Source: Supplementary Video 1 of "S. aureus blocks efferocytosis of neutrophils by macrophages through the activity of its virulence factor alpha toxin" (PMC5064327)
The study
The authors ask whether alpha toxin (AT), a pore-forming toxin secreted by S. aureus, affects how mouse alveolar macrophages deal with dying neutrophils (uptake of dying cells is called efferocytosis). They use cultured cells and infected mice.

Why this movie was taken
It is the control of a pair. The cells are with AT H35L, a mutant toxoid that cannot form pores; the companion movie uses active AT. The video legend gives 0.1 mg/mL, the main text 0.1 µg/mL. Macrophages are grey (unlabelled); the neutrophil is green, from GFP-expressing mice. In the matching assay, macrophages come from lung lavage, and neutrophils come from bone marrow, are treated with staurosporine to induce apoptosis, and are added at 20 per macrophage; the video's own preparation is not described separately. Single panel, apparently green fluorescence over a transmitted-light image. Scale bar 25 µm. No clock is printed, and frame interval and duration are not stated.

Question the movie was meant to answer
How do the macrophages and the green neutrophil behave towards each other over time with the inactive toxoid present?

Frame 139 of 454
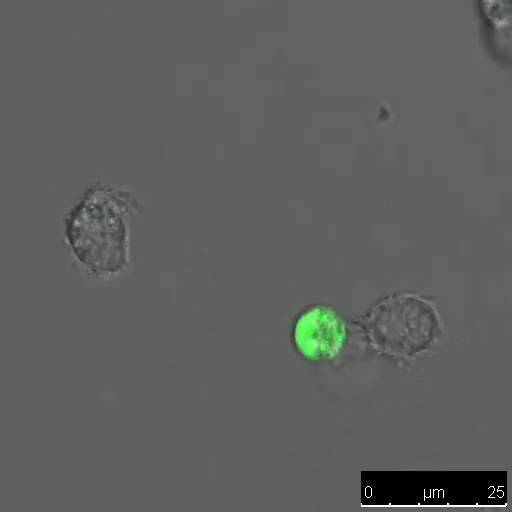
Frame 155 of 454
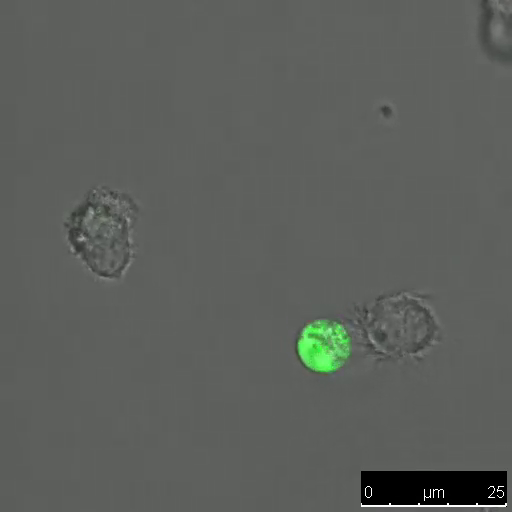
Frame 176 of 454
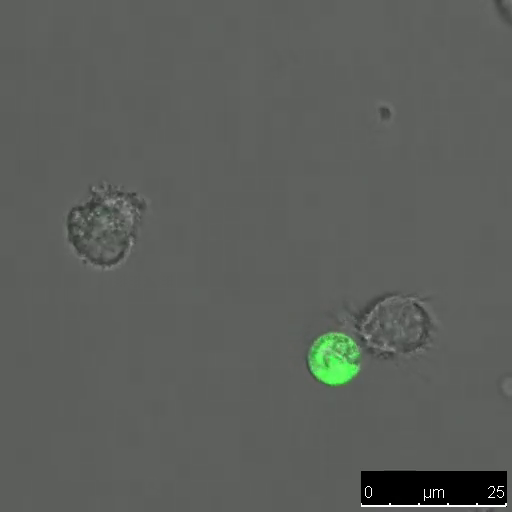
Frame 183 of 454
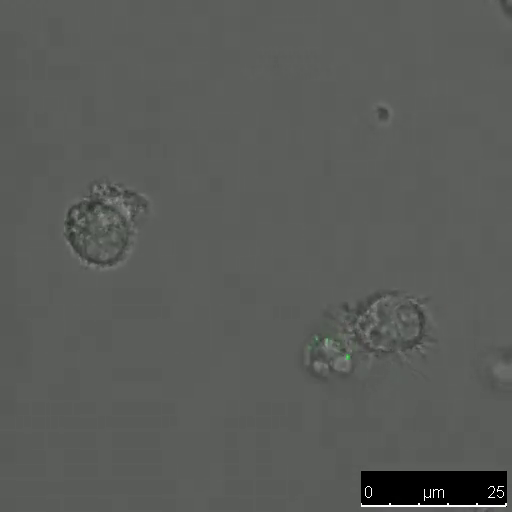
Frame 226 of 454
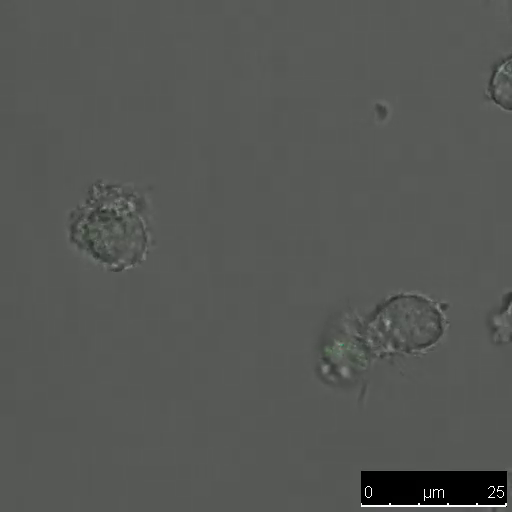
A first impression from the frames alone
The neutrophil loses nearly all cytosolic GFP within about two frames, outside the macrophage and without visible swelling or blebbing first. Seen: at frame 176 the neutrophil is bright, mottled, round and about 9 µm wide. At 182 the signal is dim, even and slightly hazy beyond the outline, and it fills areas that lacked GFP. At 183 only specks remain on a pale, lobed remnant, which is still outside at 195. Known: loss of soluble cytosolic protein through a ruptured membrane marks secondary necrosis of uncleared apoptotic cells. Inference: the barriers around the GFP-poor pockets (vacuoles or nuclear lobes) may have failed at almost the same time as the plasma membrane, so GFP entered them as it left the cell. It matters because this is the non-lytic toxoid control, and in an uptake assay such a GFP loss could be misread as digestion or as no encounter. Frame 182 could also average scans from before and after the rupture.

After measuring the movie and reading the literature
Dying neutrophil bursts before the macrophage eats it
In the control movie labelled as a macrophage eating a neutrophil, the one neutrophil followed loses almost all its green protein within two frames while still outside the macrophage, which is best explained by the cell bursting rather than being eaten or digested.

What this movie cannot settle comes first: there is no viability dye, depth stack, light control or frame interval, and only one bright neutrophil is followed. The claim covers that cell, 1 of 1.

The movie is captioned as a macrophage taking up a neutrophil. Instead, the neutrophil appears to burst while still outside. It is a sharp sphere of about 9.6 µm with flat GFP up to frame 181. GFP falls to 36% in frame 182, about 1% in frame 183, and does not return. In the same frame the cell loses its smooth outline, leaving pale lobes and a few green specks. No swelling or bleb precedes it.

Defocus was the serious rival. Earlier, the same cell drifts out of focus and its GFP drops just as low at frames 101-103. Those episodes reverse, and the cell keeps a round refractile outline. At 182 the outline is lost, the change in the cell's sharpness exceeds all 180 earlier steps, and when the remnant is later resolved again its GFP is over ten times lower than at similar sharpness before. Two results go the other way: the near macrophage also loses a little sharpness from 182 to 185, and sharpness at 182 alone resembles frame 102. I therefore keep an 8% chance for focus.

The first reader's further idea, that internal barriers failed together with the outer membrane, is not supported. None of 1,245 inner pixels brightens, and the uneven pattern persists. The haze around the cell is real in the pixels but no stronger than in out-of-focus frames.

Rupture of the plasma membrane is the best reading. Its cause is untested. Secondary necrosis is likeliest, because the matching assay uses staurosporine-treated neutrophils and some are already dye-permeable before co-culture. Imaging light or a tug by the macrophage could have triggered it.

The companion movie has one tracked neutrophil. It keeps its GFP in all 69 frames and is motile, so it is not a matched control. Nothing follows about the toxin.

The paper cites the videos only for uptake and scores uptake as GFP-positive macrophages. Loss of membrane integrity in uncleared apoptotic cells is well known. What remains is one more case, in a movie captioned as something else. It is a caution about that video, and it does not challenge the flow-cytometry result.

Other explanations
Cell or stage leaving focus, about 8%: this movie shows GFP falling to near zero by defocus (frames 101-103), and macrophage sharpness dips slightly at 182-185. Against: earlier episodes reverse and keep a round outline; here the outline is lost, the loss is permanent and the remnant comes back into view without GFP. 
Bleaching, splice or display, about 1%: flat baseline, no near-duplicate frames, scene continuous. 
Compression or averaging: frame 182 as a mix of 181 and 183 explains 61% of the GFP pattern and 52% of the red one; it can smooth 182 but not cause the loss. 
Engulfment with quenching or digestion, about 2%: body still outside. 
Triggers of rupture (share given rupture): spontaneous secondary necrosis 70%; imaging light 20%, untestable here; macrophage tug or bite 8%: the cell moves about 20 px (3.5 µm) right and down over 170-177, then sits nearly still for 4 frames before rupture, and one coincidence cannot establish cause. 
Toxoid: called inactive by the paper; untested here.

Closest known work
Nearest opened: PMC5752838, review: secondary necrosis is loss of membrane integrity in apoptotic cells not cleared, through DFNA5/GSDME pores, with little swelling described for non-selective GSDMD pores. Same kind of event. Left as new: only that one filmed neutrophil, held at a macrophage's spikes in a movie captioned as uptake, did this. 
PMC8720079 (opened): dextrans enter and leave apoptotic L929 cells; gradual permeabilisation. Differs in cell, kinetics, no phagocyte. 
PMC12697764 (opened): secondary necrosis without GSDME, so no pore can be named here. 
PMC12384366 (opened): rupture and leakage imaged in ethanol-treated HeLa; primary necrosis. 
PMC1716176 (abstract only): neutrophil secondary necrosis when lung clearance fails. 
PMC6396166 (abstract only): macrophages engulf necrotic and apoptotic thymocytes equally. 
Eight abstract-level searches found no report of this exact event.

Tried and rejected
Two scripts failed in part and were replaced. GFP entering dark pockets: tested pixelwise and by smoothed contrast, not supported. Haze as proof of leakage: rejected, out-of-focus frames match it. Pure frame blend: incomplete fit. Focus: an initial claim that neighbours were unchanged was too strong; rerun on all frames it shows a small near-macrophage dip, so the focus rival was raised from 4% to 8%. Sharpness level alone was rejected as a discriminator; outline, contrast, speed and permanence were used. Uptake of the remnant: specks and an inclusion appear at the macrophage's near edge from about 270, but transfer was not tracked and macrophages have green specks of their own, so no claim.

